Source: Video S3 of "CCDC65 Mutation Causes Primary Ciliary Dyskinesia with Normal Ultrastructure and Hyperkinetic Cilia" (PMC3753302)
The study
The authors look for the genetic cause of primary ciliary dyskinesia, an inherited disorder of motile cilia, in one family. They test a candidate gene, CCDC65, by silencing it with shRNA in primary human tracheobronchial epithelial cells (hTEC) and filming the cilia.

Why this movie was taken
It is the control for the silencing experiment. The hTEC come from normal donor lungs, were transduced with a lentivirus carrying a non-targeted shRNA, selected with puromycin and differentiated at an air-liquid interface. Cells were scraped from the culture filter, forming clusters, so that cilia could be viewed from the side. Imaging is high-speed phase-contrast video on an inverted microscope at 37°C; single grey panel, with no fluorescent marker shown. This version is described as normal speed; Video S4 is the reduced-speed version. The frames carry no clock or scale bar, and the frame rate for these cultured-cell recordings is not stated. The file was matched by its order in the supplement; no label in the frames confirms it.

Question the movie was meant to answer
How do the cilia of cells given the control shRNA move, as a reference for CCDC65-shRNA cells?

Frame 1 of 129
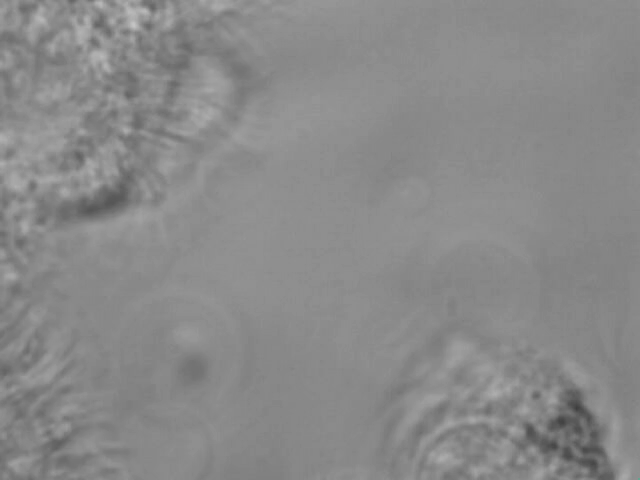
These human airway epithelial cells have differentiated into multiciliated cells, and scraping them off their filter has left clusters whose apical surfaces can be seen from the side. In the upper-left cluster, fine, roughly parallel cilia project from the rounded cell margin into the medium, and a second cluster below it carries a denser fringe of similar filaments. The rounded cells at lower right show no cilia I can resolve with confidence.

From other work, each motile cilium is built on a 9+2 microtubule axoneme. Dynein arms burn ATP to slide neighbouring doublets, and the nexin-dynein regulatory complex links the doublets and helps turn sliding into a controlled bend. A fast effective stroke and a curled recovery stroke then propel fluid and mucus. CCDC65 belongs to that regulatory complex, so losing it would be expected to disturb the beat more than remove the cilia. The non-targeted shRNA should leave CCDC65 intact, so these cells test whether transduction, selection and scraping still permit a normal beat.

At this moment the cells have clearly built cilia. Those on the upper cluster stand out fairly straight, some side by side at similar angles, but one frame cannot say whether they are mid-stroke or at rest.

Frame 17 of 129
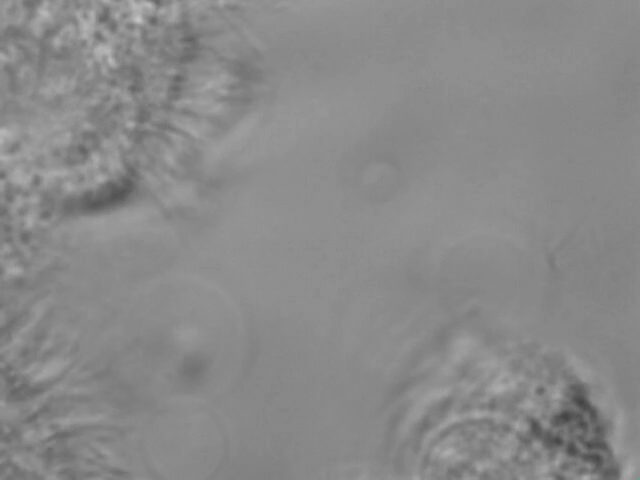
The control cilia are beating, which settles the question the first frame left open. On the upper cluster, a pair of flank cilia stands nearly straight, curls distally toward the lower margin, is straight again by mid-interval, bends, extends once more, and is now curved. The cilia at the cluster's lower corner fan downward and sweep outward on the same rhythm, one cycle about every six frames. Their bases stay put on the cell surface while the cluster creeps only slightly, so the cilia are bending actively. The repeated bending fits dynein-driven sliding alternating between doublets on opposite sides of the axoneme, with the regulatory complex presumably intact.

Neighbouring cilia lean together but not identically, and the lower cluster's fringe also rearranges, so beating is not confined to one cell. The unknown frame rate leaves the beat frequency in hertz open, and overlap hides which half is the effective stroke.

A small round body in the medium moves toward the upper cluster, rocking back and forth once per beat as it comes. That rocking ties it to ciliary flow; its net approach could also include passive drift.

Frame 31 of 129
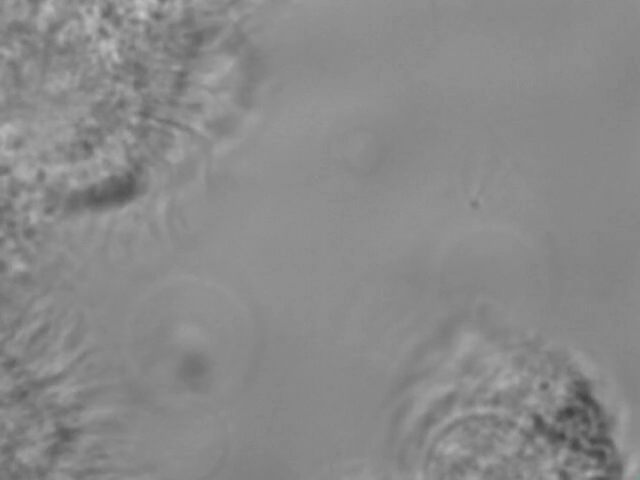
The control cilia keep beating through this interval, and the beat is clearly cyclic. At the lower corner of the upper cluster, cilia fan downward into the medium, sweep into a bundle lying along the margin toward the open side, extend downward again, sweep back to nearly the same bent posture, and are now fanned and curved, at about six frames per cycle. Returning to similar shapes from fixed bases fits dynein activity switching sides around the axoneme. Where the reduced-speed version of this recording overlaps, it shows the same cycle with no extra beats hidden between frames. Cilia higher on the same margin hold different shapes at the same moment, so the cluster is not beating as one synchronous unit, though they repeat at the same rate.

The medium is moving too: a fine branched particle travels steadily toward the upper cluster, while the round body advances less and rocks in time with the beat. All three cell clusters creep slowly together, so there is some drift of the preparation or stage, but the branched particle moves many times farther and the other way. Cilia-driven flow is the likely cause, although convection or settling after scraping could contribute.

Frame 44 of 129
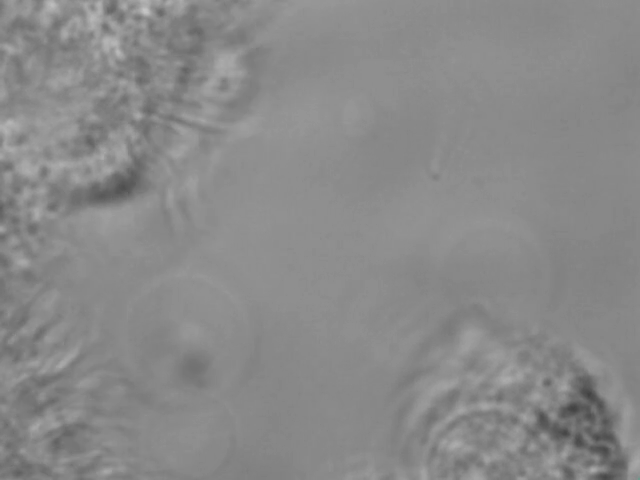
The control cilia go on beating with no visible tiring, and both ciliated clusters now show repeated changes of posture. On the upper cluster, the lower-corner cilia sweep from a downward fan to lie along the margin, fan out again, gather into a bundle pointing toward the open medium, then extend downward once more. The pair higher on the flank alternates between distally curved and nearly straight, ending straight. Straightening as well as bending fits continued switching of dynein activity around the axoneme.

The lower cluster's fringe moves unevenly: its upper cilia mostly keep an oblique lean, while those below shift between spread, extended and curled. Nearby cells are probably at different phases, though scraping may also have left them facing different ways.

The branched particle keeps approaching the upper cluster, but the round body now travels mainly along its flank rather than toward it. Such differing paths fit local ciliary flow better than uniform drift, although the two may lie at different depths. The lower-right cells still show no convincing beat.

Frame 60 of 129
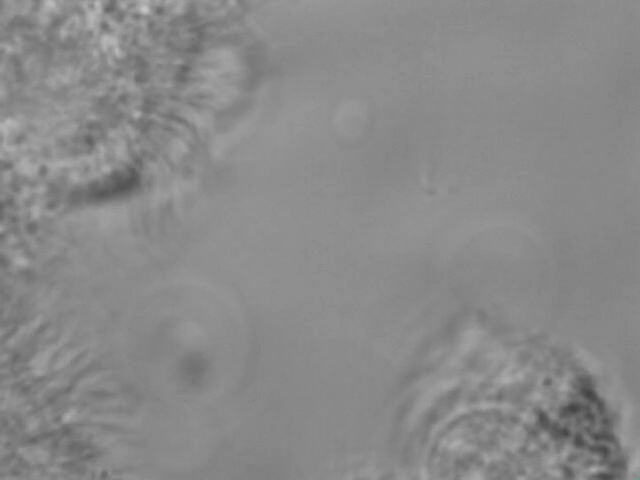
The upper cluster's cilia are driving the medium back and forth, and the link between beat and flow is now more direct. The lower-corner cilia alternate between a downward fan and a sweep toward the open medium, about three times at six frames per cycle, ending fanned. Whenever they sweep outward, the round body shifts away from the cluster; when they fan down again, it shifts back, with little net travel. The branched particle rocks nearly in step with it. At this scale viscosity dominates, so fluid should follow each ciliary movement almost at once, which convection or settling would not produce.

The flank pair is mostly straight when the corner cilia are swept out and curved toward the lower margin when they are fanned, so neighbours hold a phase relation, probably through hydrodynamic coupling. The lower fringe keeps reshaping, too.

About a third of the way in, both particles lurch toward the upper cluster and all the cell clusters shift a little within the same few frames. From then on the branched particle turns back, while the beat keeps its rhythm. A brief disturbance or change in background flow is therefore a candidate for the turn, alongside a local recirculating eddy.

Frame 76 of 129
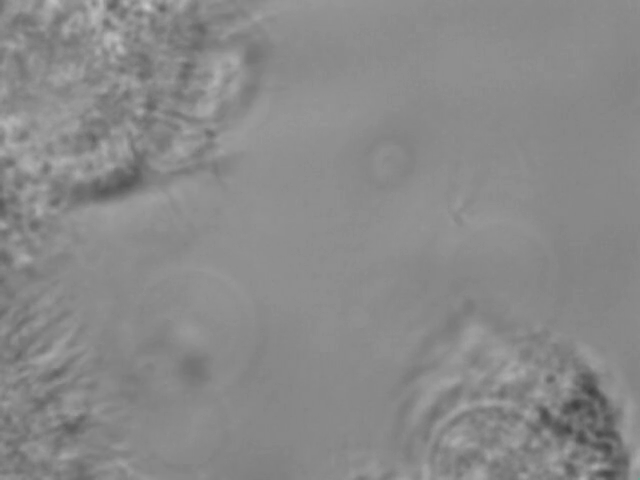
The control cilia now appear to be moving the medium in one net direction, as well as rocking it. The round body steps away from the upper cluster when the corner cilia sweep outward, then stalls or slips back when they fan down, so it gains ground over about three swings. The branched particle also retreats toward the lower-right cells. The body's changing halo suggests it is also changing depth, so the flow is probably three-dimensional.

At this scale a perfectly reversible stroke would transport nothing. Net travel therefore fits an asymmetric beat, with the outward sweep as the likelier effective stroke. But the same beat accompanied the body's approach earlier, so its net direction must also depend on where it lies in the flow, on cilia out of view, or on a background current.

The flank pair curls toward the lower margin at or about a frame before each downward fan of the corner cilia and straightens just after it, so the phase relation holds: these neighbours share one rhythm with a slight offset. The lower fringe keeps changing its lean and spread, and beating shows no sign of failing.

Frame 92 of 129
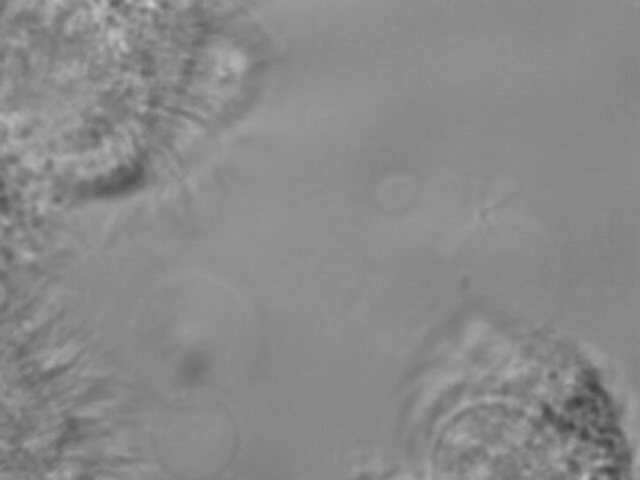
The control cilia keep working as a pump, and the flow they appear to set up looks more like circulation than the single net direction I suggested earlier. The corner cilia of the upper cluster go from swept outward to fanned down, obliquely outward, down again, then through an oblique angle to a full outward sweep, ending fanned. The round body again advances with the outward swings and slips back on the fans, now gaining ground mostly toward the level of the lower-right cells while keeping its distance from the upper cluster's flank. The branched particle moves farther from the upper cluster and changes orientation, probably tumbling in shear. A small speck beside the lower-right cells lifts away from them, against the body's net course. An eddy between the clusters would explain these paths, though depth differences could contribute.

The flank pair curls toward the lower margin around each downward fan and has already straightened by the frame after it, so it stays locked to the corner cilia with a small offset. The lower fringe keeps beating, so the control shRNA cells still show sustained motility.

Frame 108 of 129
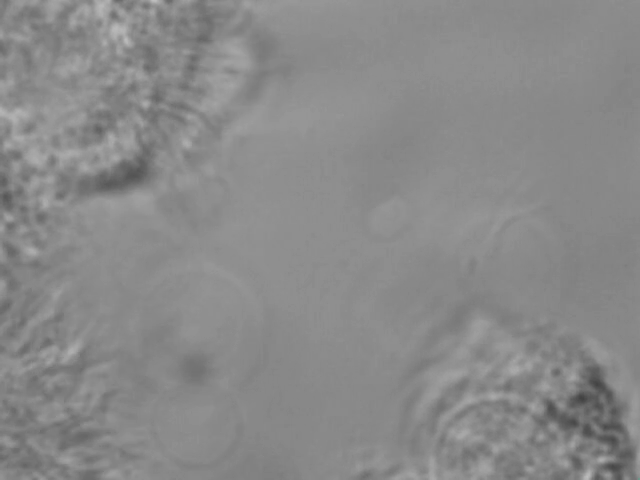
The control cilia go on pumping, and the flank pair on the upper cluster now gives the clearest readout of the beat. It reaches out nearly straight, curls toward the lower margin and extends again about three times, with a distal curve when last seen. The round body follows: it advances toward the level of the lower-right cells when the pair is extended and partly slips back when it is curled, ending with net progress. The corner cilia also change posture, but overlap makes their strokes hard to read, so I would not rest the case for an effective stroke on them alone.

The branched particle moves farther from the upper cluster and now presents as a long, curved filament, probably because it has rotated or changed depth. The speck keeps lifting off the lower-right cells, against the body's net course, so circulation remains plausible.

In the lower fringe, the upper cilia keep their oblique lean while those below alternate between extended and curled, suggesting that these cells retain local timing rather than one shared rhythm.

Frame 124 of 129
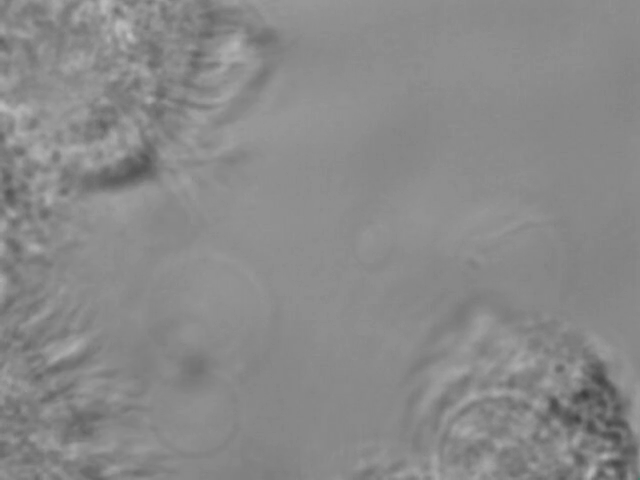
The control cilia are still beating strongly near the end of the recording, and the corner and flank cilia of the upper cluster give one consistent account of the flow. The corner cilia fan downward, sweep outward along the margin, fan down again, sweep outward again, point down once more and finally spread mostly outward. The round body advances on the outward sweeps and slips back when they point down, ending nearer the level of the lower-right cells. It slips back when the flank pair curls toward the lower margin and advances while that pair straightens or curls the other way, so both groups keep the same relation to the flow. Net progress still fits an asymmetric stroke, although other cilia probably contribute.

The filament rotates with little travel, as expected in local shear. The speck mostly rocks in place instead of continuing to lift, which weakens the case for circulation.

The lower fringe still curls and extends locally. Overall, these control cells retain repeated, wide bending that moves fluid, but without a known frame rate I can't give a beat frequency in hertz.

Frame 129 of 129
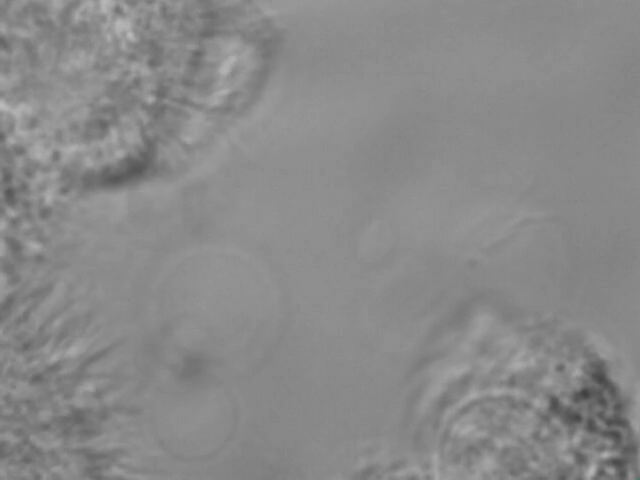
The control cilia are still beating when the recording ends, with no sign of stalling. The corner cilia of the upper cluster sweep outward along the margin, return to a downward fan, briefly show hooked shafts below the corner while others extend outward, and finish gathered along the margin. The flank cilia curve and then extend again. Hooked and extended shafts together suggest neighbouring cilia slightly offset in phase, each bent by its own dynein cycle.

The round body slips back as the corner cilia return and advances again as they start outward, ending almost where it began, and the filament and speck hardly shift. This is about one more turn of the same beat-locked rocking, with little net gain in so short a stretch. Several groups of cilia, some perhaps out of view, probably drive it together.

The lower fringe swings between an oblique lean and a flatter spread. As a reference, these cells show sustained, wide bending at a steady rhythm; beat frequency in hertz and normal stroke shape remain unmeasured here.

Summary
Human airway epithelial cells given the control shRNA have built cilia that beat from the first interval I could compare (frames 1-17) to the end (frame 129). From other work, axonemal dynein bends each cilium while the nexin-dynein regulatory complex, which includes CCDC65, helps shape the bend. The upper cluster's cilia keep fixed bases while curling, straightening and sweeping. Its corner cilia fan downward and sweep outward about once every six frames, about 21 times in all, and its flank pair curls and extends at the same rate with a small, steady offset. The lower fringe bends on its own, faster rhythm, roughly every four to five frames, so separate cells set separate rates.

The medium responds. The round body rocks once per beat throughout, farthest out when the corner cilia are swept outward. Its net course is separate: it approaches the upper cluster until about frame 49, retreats until about frame 76, then crosses the gap toward the level of the lower-right cells at a nearly constant distance from the flank. The branched particle also approaches and then turns back at about frame 50, just after both particles and the clusters lurch slightly. The beat does not change there, so background flow may have. The clusters also creep together by about half a cilium's length over the movie; this runs against the body's later course and cannot explain it.

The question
Control-shRNA cilia move actively, repeatedly and through wide bends, at a steady rhythm without visible fatigue. Cilia on the upper cluster are phase-locked to each other but not to the lower cluster. Frames 1-44 show the repeated bending, frames 44-92 show fluid rocking with it, and frames 108-129 show it persisting. Frame 76 shows the corner cilia swept outward, against the downward fan in frame 31.

The movie answers the question partly. It establishes motility, large bends and a regular rhythm as a reference. The reduced-speed version of the same recording (covering about frames 25-55) shows no beats hidden between frames, so the rhythm is not an aliasing artefact, but without a frame rate it cannot be given in hertz. Overlapping cilia leave the effective and recovery strokes unassigned; the outward sweep is the likelier effective stroke. Beat-locked rocking is clear evidence that the cilia move fluid, whereas net pumping is less certain. The movie cannot show what CCDC65 loss does, nor that every ciliated cell is motile; that needs the matched silenced cells and replicates.

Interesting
1. The branched particle (frames 31, 76) later appears as a long, curved filament (frames 108, 129), roughly as long as the neighbouring cilia. It could be a shed ciliary tuft, a mucus strand or debris. Confidence in its identity is low. Acetylated-tubulin and mucin staining of the medium would separate these.

2. Smooth, rounded outlines lie beside the lower ciliated cells and near the lower-right cells, shifting with the clusters (frames 1-129). They may be membrane blebs raised by scraping, or out-of-focus cells or droplets. Confidence is low to moderate. A membrane dye with a viability stain, through a focus series, comparing scraped and intact cultures, would test this.

3. The lower-right cells show no convincing cilia or beat, while the other two clusters do. They could be secretory, basal or incompletely differentiated cells, or ciliated cells facing away. I am moderately sure of the absence in this plane, not of the cause. Staining for FOXJ1, acetylated tubulin, MUC5AC and KRT5, with focus stacks, would distinguish these and show whether the fraction changes with shRNA.

